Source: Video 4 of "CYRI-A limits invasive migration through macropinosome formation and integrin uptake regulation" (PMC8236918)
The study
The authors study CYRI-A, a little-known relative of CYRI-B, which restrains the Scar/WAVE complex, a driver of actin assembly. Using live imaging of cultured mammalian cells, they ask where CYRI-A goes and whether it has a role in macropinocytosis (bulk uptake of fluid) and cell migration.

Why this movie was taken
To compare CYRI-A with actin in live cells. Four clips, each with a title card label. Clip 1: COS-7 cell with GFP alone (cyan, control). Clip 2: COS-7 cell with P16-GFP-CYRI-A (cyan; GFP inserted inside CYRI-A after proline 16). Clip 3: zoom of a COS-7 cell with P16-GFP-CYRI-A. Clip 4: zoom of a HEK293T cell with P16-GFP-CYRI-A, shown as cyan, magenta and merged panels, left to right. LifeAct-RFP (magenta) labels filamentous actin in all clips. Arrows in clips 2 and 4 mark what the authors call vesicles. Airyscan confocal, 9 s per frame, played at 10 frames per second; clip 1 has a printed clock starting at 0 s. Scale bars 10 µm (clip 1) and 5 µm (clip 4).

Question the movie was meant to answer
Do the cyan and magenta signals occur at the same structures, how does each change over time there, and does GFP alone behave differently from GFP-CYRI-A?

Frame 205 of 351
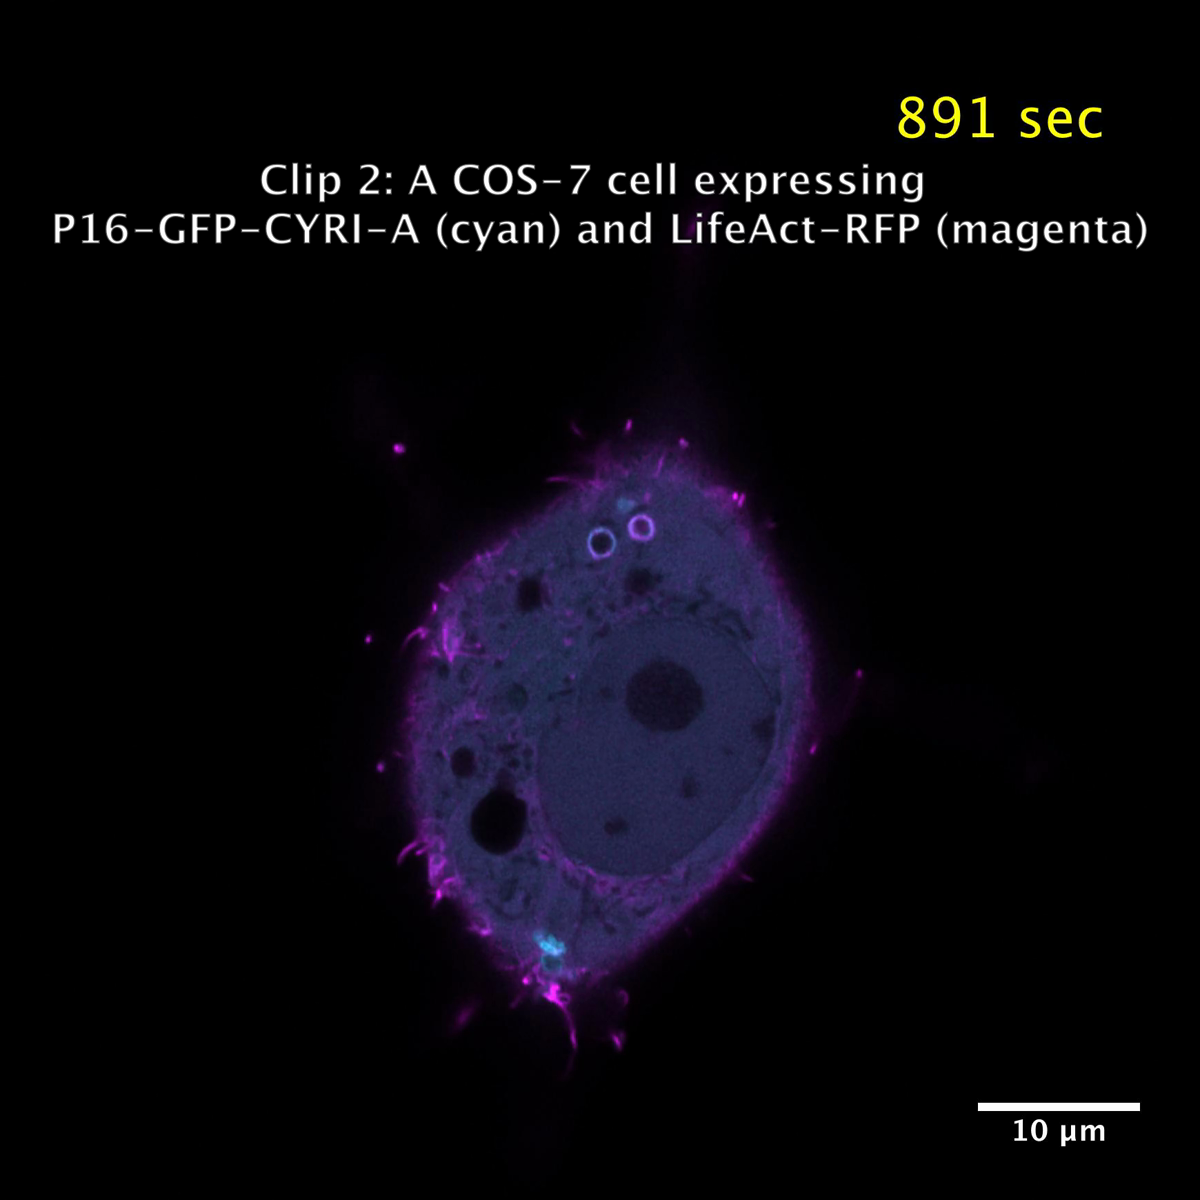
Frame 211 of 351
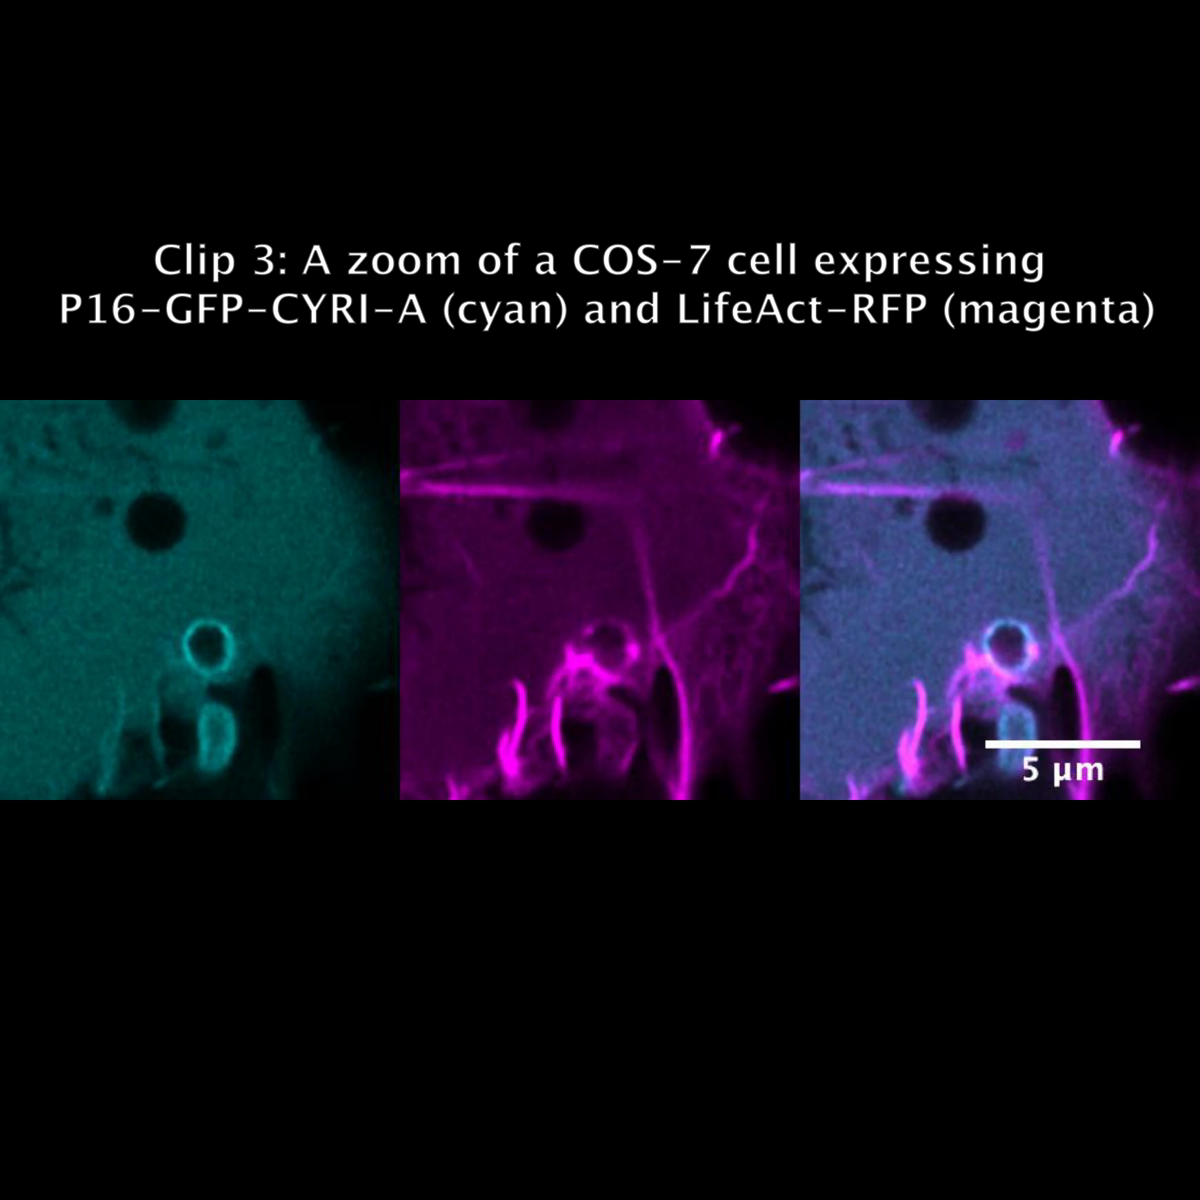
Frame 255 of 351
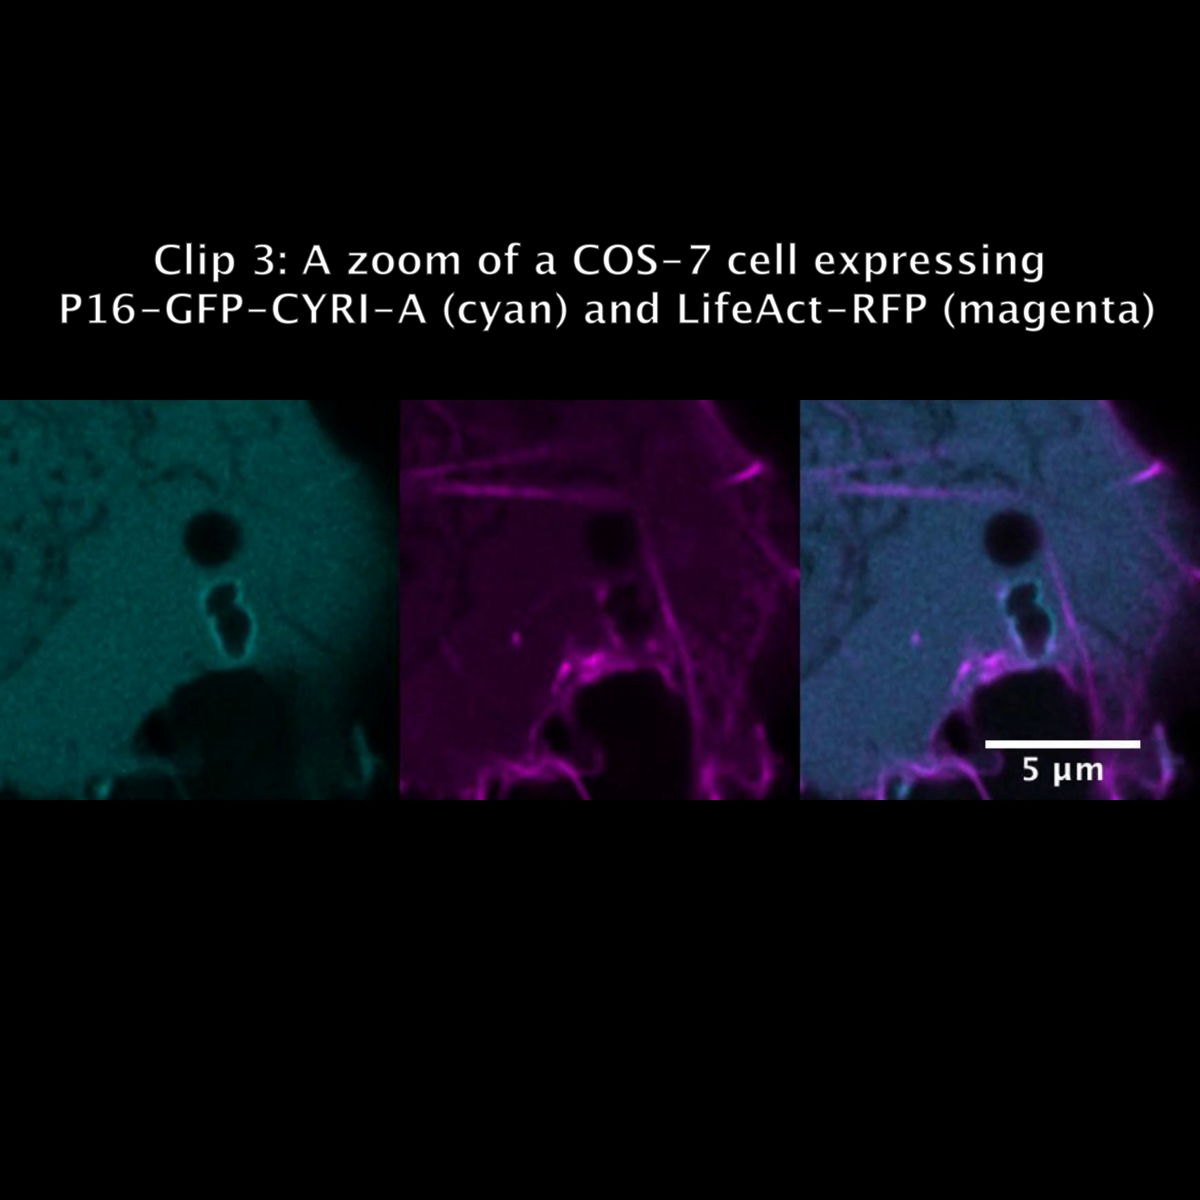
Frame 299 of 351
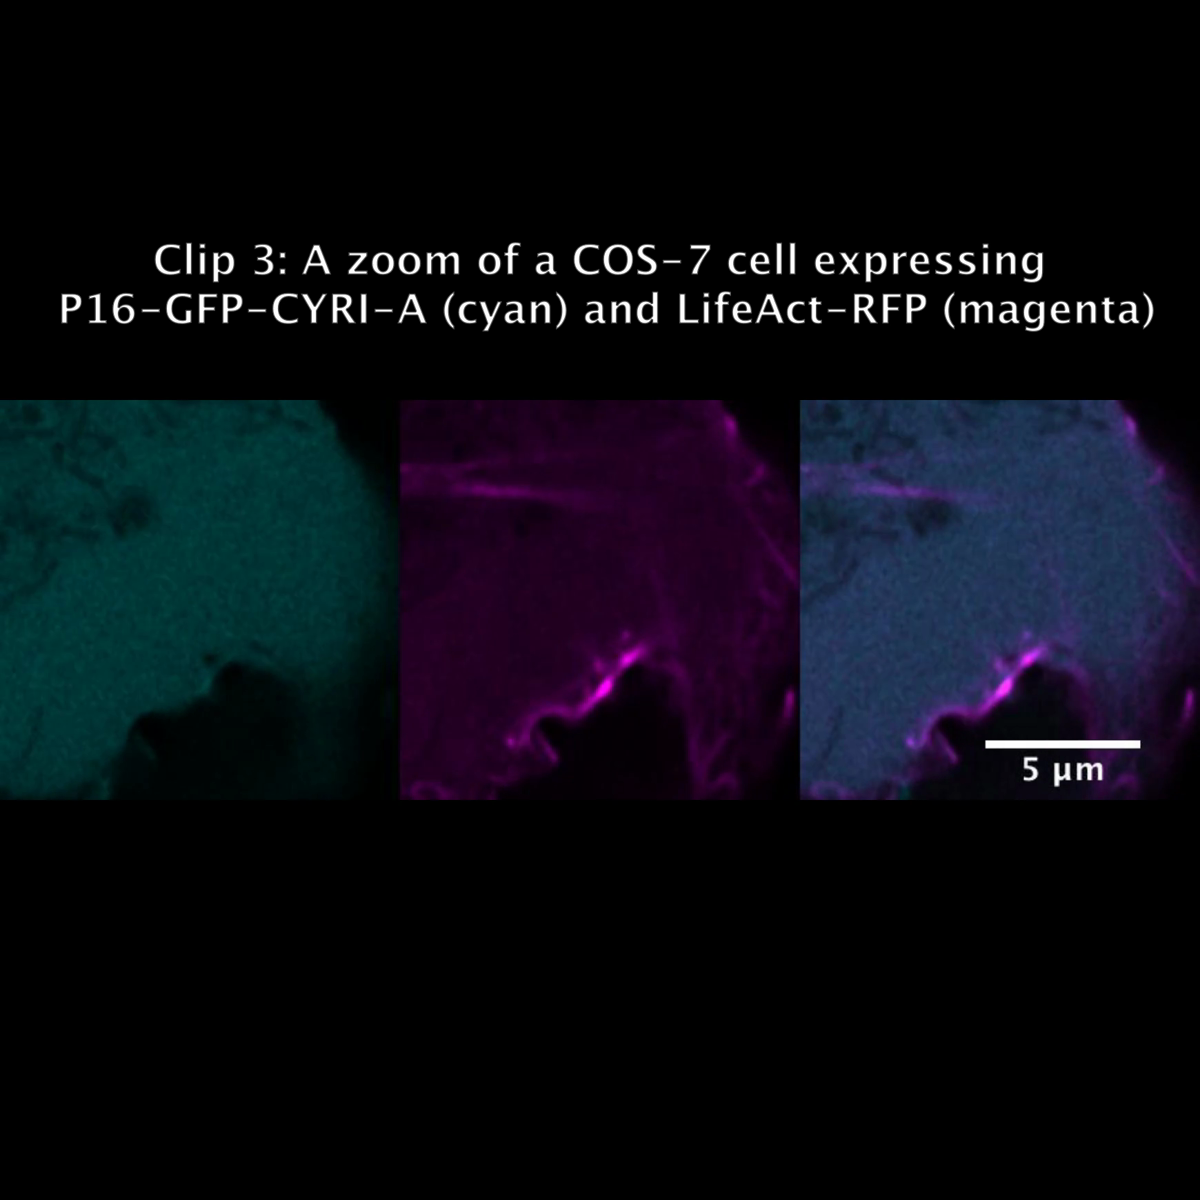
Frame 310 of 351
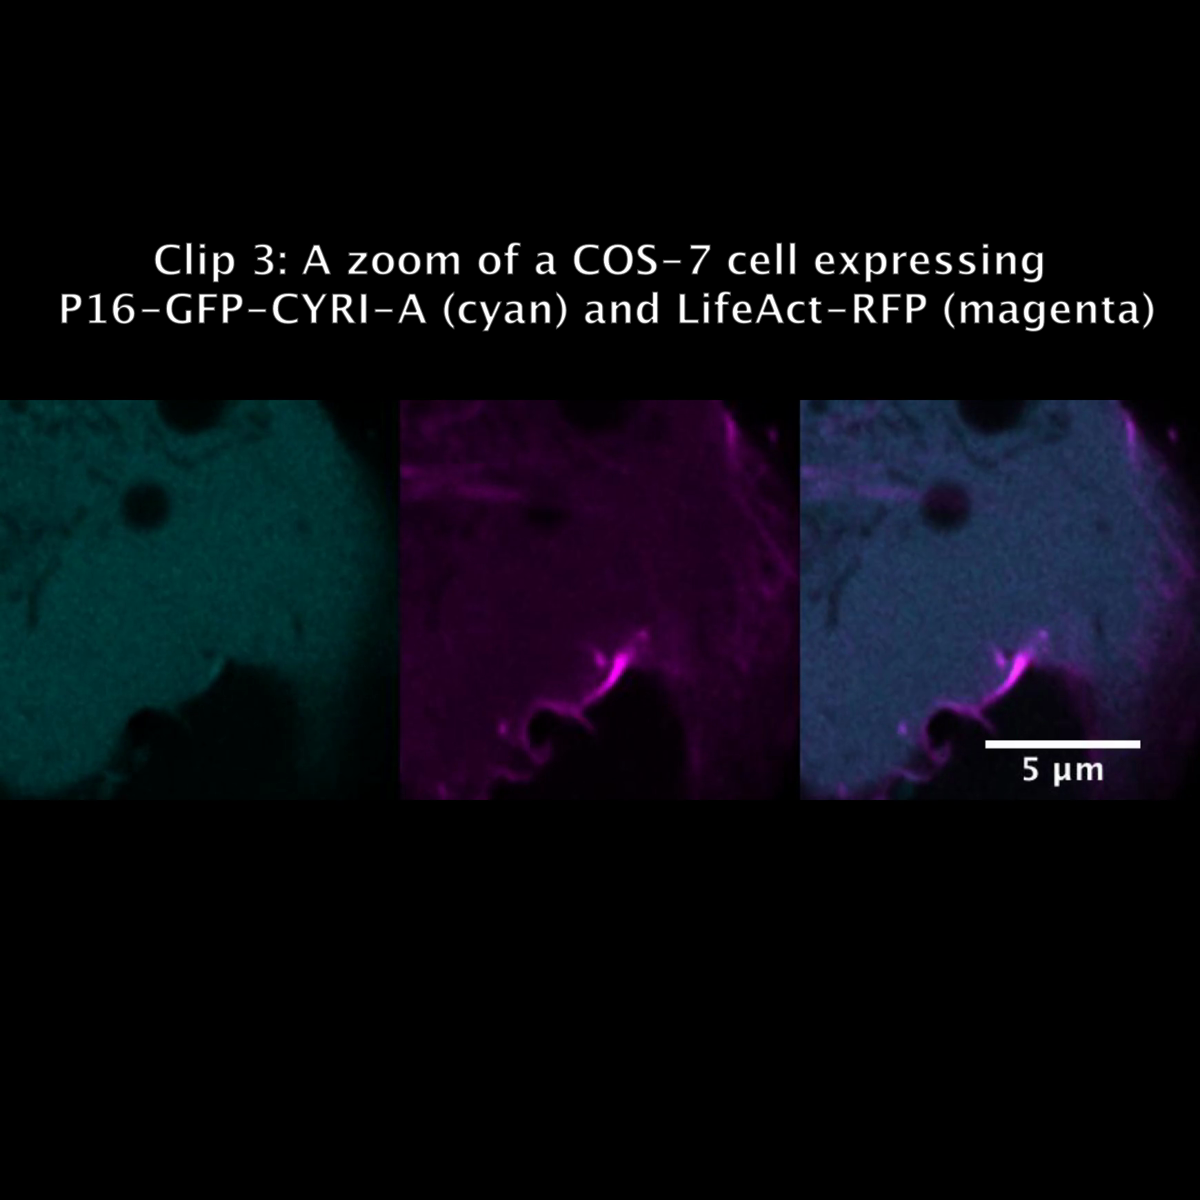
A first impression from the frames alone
CYRI-A disappears within half a minute of two compartments opening into one. Seen: both compartments and their shared partition are strongly coated at frame 251. The partition opens at 378-387 s, one waisted outline with weak CYRI-A remains at frame 255, and the coat is gone by about 405 s. No full LifeAct coat returns, unlike earlier losses. Cytosolic CYRI-A remains, so bleaching is unlikely. Inference: fusion may trigger release through Rac1 inactivation, a phosphoinositide switch or Rab conversion; or maturation may cause both fusion and release.

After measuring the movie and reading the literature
CYRI-A leaves two fluid vesicles as they merge
In one event, two touching fluid-uptake vesicles opened into one and lost their CYRI-A coat within about half a minute; a few vesicles that were not seen to merge lost theirs about as fast, so merging does not appear to be required, but its role was not tested.

What is untested comes first. This is 1 clear fusion in 1 COS-7 cell, with no lumen dye, no blocked fusion and no RAC1, lipid or RAB5A marker. Cause cannot be decided.

The observation holds. Two CYRI-A-coated compartments touch at the base of ruffles. At 378 s both walls are coated and a thinning partition remains; at 387 s the partition is gone and one waisted outline is left; by 405 s the coat equals cytosol. Excess CYRI-A on the upper wall falls 100, 54, 17, 1 % in 27 s. Cytosolic GFP is flat and the lumen stays sharp, moves inward and rounds up, so bleaching and defocus are excluded. No LifeAct coat reforms and CYRI-A does not return in the frames measured.

Is fusion needed? Of 5 candidate unfused losses, chosen by eye, 3 hold up. The same upper compartment, still separate, fell to 17 % in 27 s, though it did not empty and later reloaded. A docked HEK293T compartment fell to 4 % in 18 s beside coated partners, leaving a dark lumen. A Video 1 COS-7 vesicle lost CYRI-A over about 36 s while keeping RAB5A (by eye). Two fail: one ring may have left the focal plane, and one compartment was two-lobed and may itself be a fusion. So fusion does not appear to be required; whether it hastens or finalises loss is open.

Evidence against my reading deserves equal weight. The outer wall held steady until the interval in which the partition opened, and about half the coat was still there when it had. Loss after fusion was complete and lasting, unlike the earlier loss in the same cell. Fig. 4 F shows a slower decline, about 60 s. Three further shapes elsewhere could be fusions before loss.

For shared maturation: LifeAct on the upper wall was nearly gone by frame 252 and on the partition by 253, one frame before opening. In RPE1 cells, nascent Phafin2-pulse macropinosomes do not fuse despite contact, and later-stage ones do. The source paper already shows CYRI-A giving way to RAB5A. I infer that leaving cortical actin and changing membrane identity both end CYRI-A binding and permit fusion, at about 60 %; fusion-triggered or fusion-locked release about 22 %; chance overlap with one of several CYRI-A pulses about 15 %.

Fusion of CYRI-A compartments was not found in the source passages read or in five searches. It is an expected instance of known maturation, of modest interest.

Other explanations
1. Fusion triggers or finalises release, about 22 %. For: timing of the outer-wall drop, both lobes together, permanent; up to 4 undecided shapes elsewhere in which lobes might merge before loss. Against: 3 of 5 unfused controls lose CYRI-A without a seen fusion; LifeAct had gone first. n = 1 clear event.
2. Chance overlap of the end of a CYRI-A pulse with a fusion, about 15 %. For: peaks had already come and gone near frames 213-218, 229-232, 237-241 and 249-253. Against: no further pulse afterwards.
3. No true fusion: the partition left the plane, or the compartments were joined in 3D all along, about 3 %. For: single plane, low partition readings at 247 and 250 (possibly the sampling line). Against: one continuous outline that rounds into one oval.
4. Bleaching or defocus, under 1 %: steady cytosol, sharp lumen.

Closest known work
Nearest opened: PMC8590015 (Phafin2, passages). Nascent macropinosomes with a short Phafin2 pulse (about 40 s) cannot fuse homotypically despite extensive contact and fuse readily in the later stage (n = 53, p < 0.0001); they lose the first pulse on escaping the actin layer. Same: short cortical coat, then fusion competence. Differs: other protein, RPE1 cells; here the partition opened with about half the CYRI-A still on the wall. What is left as new: one example of CYRI-A loss coinciding with homotypic fusion.
PMC8236918 (source, opened): same protein and movie; CYRI-A loss before or with RAB5A; fusion not found described.
Abstracts only, not opened: PMC2726762 (Rab21 arrives after PI(4,5)P2 and PIP3 fall); PMC8203412 (macropinosomes complete after photo-Rac1 is switched off); PMC8980073 (early-late macropinosome fusion with Rab5-to-Rab7 conversion in Dictyostelium); PMC514490 (Rabankyrin-5, RAB5/PI3P effector promoting early endosome fusion).

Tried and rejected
The automatic track of the lower compartment locked on the cell exterior and was discarded; centres from a check were used, with frames 254-259 set partly by eye. Volume conservation could not be tested, because the threshold area shrinks when the rim glows.
Rejected as unfused controls on re-reading: small Video 1 ring (100, 36, 3 % in 18 s, no dark lumen left) and larger Video 1 compartment (two-lobed at frames 19-22).
Undecided, fusion or not: clip 4 large compartment frames 329-332 (100, 76, 19, 3 % in 27 s, lobed outline at 331); clip 4 frames 340-342, two rings become one dark vesicle; Video 1 clip 1 frames 23-28, waisted compartment rounds up and loses its coat over several frames. Video 2 clip 5 docked pair dims and rebrightens, too coarse to score.

